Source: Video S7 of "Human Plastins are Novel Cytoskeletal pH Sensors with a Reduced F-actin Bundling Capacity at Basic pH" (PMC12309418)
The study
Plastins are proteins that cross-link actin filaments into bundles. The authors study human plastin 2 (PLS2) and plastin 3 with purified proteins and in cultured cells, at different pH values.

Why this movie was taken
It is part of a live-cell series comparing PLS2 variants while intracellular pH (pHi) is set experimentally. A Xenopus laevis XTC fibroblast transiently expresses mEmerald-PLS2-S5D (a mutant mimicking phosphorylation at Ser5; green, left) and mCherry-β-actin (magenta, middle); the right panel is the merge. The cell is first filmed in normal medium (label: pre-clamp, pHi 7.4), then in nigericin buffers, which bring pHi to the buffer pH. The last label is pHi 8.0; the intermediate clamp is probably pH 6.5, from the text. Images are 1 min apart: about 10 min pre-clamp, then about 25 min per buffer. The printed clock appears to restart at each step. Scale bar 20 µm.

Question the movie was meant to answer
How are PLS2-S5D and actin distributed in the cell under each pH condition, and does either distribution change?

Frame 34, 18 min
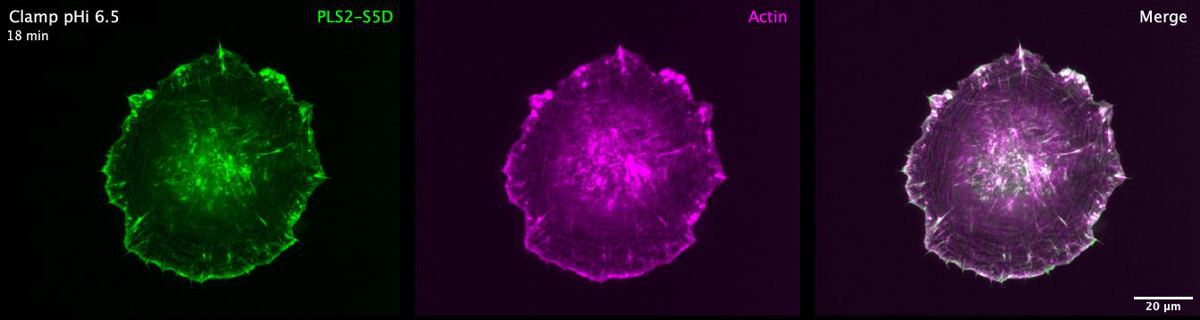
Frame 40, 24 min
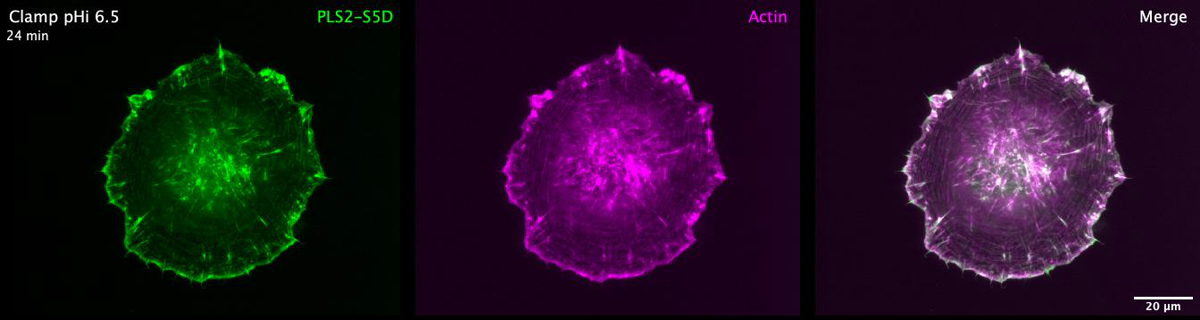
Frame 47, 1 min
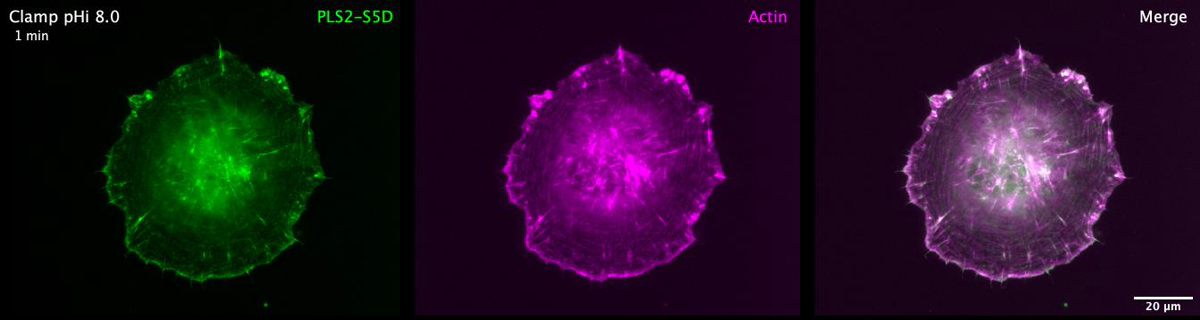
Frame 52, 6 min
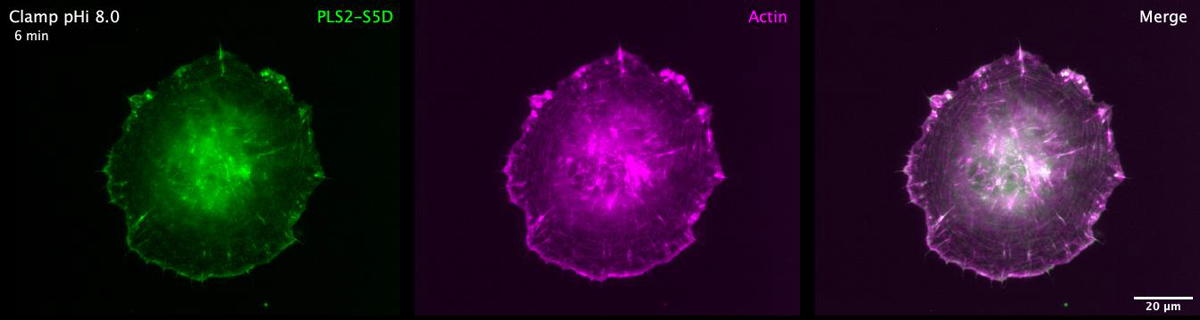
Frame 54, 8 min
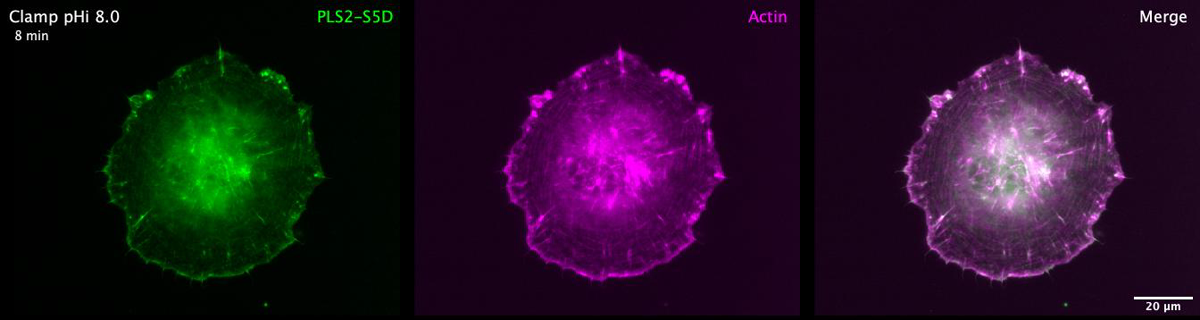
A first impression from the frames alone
The Ser5 phosphomimetic does not hold plastin on actin at pHi 8.0: PLS2-S5D shifts to the diffuse pool while the actin layout stays. Between the last pHi 6.5 image and the first minutes at pHi 8.0, plastin dims on rim, arcs, needles and central streaks while haze brightens over the cell body. Actin keeps the same rim, arcs and main fibre and loses far less at the rim (seen). Whole-cell plastin signal hardly changes, so the protein is redistributed (from the earlier measurements). Phosphorylation at Ser5 is reported to favour actin association, so it was open whether S5D would override alkaline release; in this cell it does not. The inference is that pH sensing acts largely independently of the Ser5 switch and lowers occupancy on surviving filaments. The caveats are one cell, a fixed clamp order, possible pH sensitivity of mEmerald and a slight focus or thickness change.

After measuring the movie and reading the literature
Phospho-mimic plastin still leaves actin at alkaline pH
In the one filmed cell, a plastin mutant that mimics Ser5 phosphorylation loses about half of its signal on actin structures when the cell is made alkaline, much as normal plastin does in another cell, and the source paper already reports this.

Plastin 2 cross-links actin. In Vero cells a Ser5 phosphomimetic associates with actin faster (PMC2821400), so one can ask whether S5D stays bound when the cytoplasm turns alkaline. In the one S5D cell filmed it does not, and the source paper already says so. What was not tested comes first: there is no S5A, no real phosphorylation, no return to pH 7.4, no live free-tag cell and no FRAP by pH.

Seen: between frame 40 (pH 6.5) and frame 54 (pH 8.0), plastin contrast on actin structures halves (50.4 to 25.8), rim plastin halves (40.6 to 21.5) and the centre brightens (79 to 115); actin contrast falls 12% and rim actin 8%. The plastin/actin ratio falls in 12 of 12 sectors and under all five mask settings. Spacers, offset, drift and saturation do not explain it. Blur that matches the actin change predicts green at 0.87-0.93; it is 0.55.

Controls, one cell each: the late ratio is 0.52 in wild type, 1.24 in S5D/H207K and 1.00 in S5D/H207Y; sectors below 0.8 number 12, 0 and 1 of 12.

Against a simple reading: in H207K the centre also gains green (+41%) and the rim loses it (0.62), along with actin, so haze and rim alone are not specific. Actin is not still; the edge retracts. From pHi 7.4 to 6.5 the S5D plastin/actin ratio does not rise. In Figure S4C, 3 of 3 S5D cells at the first pH 8.0 clamp keep a visible rim, though few fibres (by eye), so the size of the rim loss may depend on clamp history. Purified ABD1-H207K still loses actin binding at pH 8.0.

Best explanation: alkaline pH weakens plastin's hold on actin and S5D does not prevent it (95% for fibres). That pH sensing is independent of the Ser5 switch is an inference: S5D is reported not to change the protein in vitro.

The paper states the result for WT and S5D and notes that actin is only marginally affected. Figure S5C,D shows this very cell with kymographs. Figure 5B counts 31 and 36 S5D cells, with colocalisation strongly lower at pH 8.0, WT not different from S5D, and free mEmerald unchanged. Figure S4C shows another clamp order. 

What is left as new is a pair of live ratio curves, one cell per construct. Score low.

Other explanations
1. mEmerald brightness changing with pH: a uniform change cannot move signal from structures to haze; H207K with the same tag keeps 1.17 of its structure contrast; fixed free mEmerald shows no change in colocalisation (n = 22 and 20). Main cause 2%. 
2. Focus or thickness change: real as a contributor, since centre actin rises 21% in S7 and 37% in H207K, and H207K centre green rises 41%. As main cause 3%: matching blur predicts green 0.87-0.93, not 0.55. 
3. Display rescaling between clamps: offsets equal; scaling cannot raise the centre and lower the rim. Under 1%. 
4. Order, time or bleaching: bound share rises, not falls, during 25 min at 6.5 (7.6 to 9.3%). Fig. S4C uses another order: cells at 8.0 first lack fibres but keep a rim (3 of 3), cells at 6.5 have fibres (3 of 3, one fainter), cells at the second 8.0 are diffuse (3 of 3) (by eye, different random cells). So order may shape the size of the rim loss; as main cause of fibre release 3%. 
5. Nigericin-induced calcium: authors argue for under 2 min in calcium-free buffer; H207K does not release. 3%. 
6. Loss of actin structures: actin contrast 0.93 and rim 0.95 of pH 6.5 with moving masks; minor part only.

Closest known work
PMC12309418 (source, opened): same construct, same cell, same result, plus more cells, another clamp order and free mEmerald. Left as new: only the live plastin/actin ratio curves, n = 1 cell per construct. 
PMC2821400 (opened, passages): FRAP of GFP-L-plastin WT, S5A, S5E in Vero cells; phosphomimetic associates faster, S5A is more diffuse. Same: Ser5 and actin association in live cells. Differs: Ser5 variants compared, no pH manipulation in the passages read. 
PMC7898450, PMC10150066 (not opened, search abstracts only): Ser5 phosphorylation and S5A phenotypes.

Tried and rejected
Fixed masks: edge retraction lowers both channels. Pixel correlation of green and red: 0.85 to 0.81, does not register the release. Haze and rim brightness as stand-alone measures: rejected, H207K shows haze gain and rim loss too. Pre-clamp comparison: black level differs; H207Y ratio 1.76 before the clamp against 1.00 at 6.5 and H207K 0.88 against 1.00 show that it is not reliable, or that the mutants are not wholly insensitive over 7.4 to 6.5. H207Y ratio also jumps to 1.25 at frame 46 and settles back. A separate pH effect on actin: cannot be split from focus or thickness in one plane.

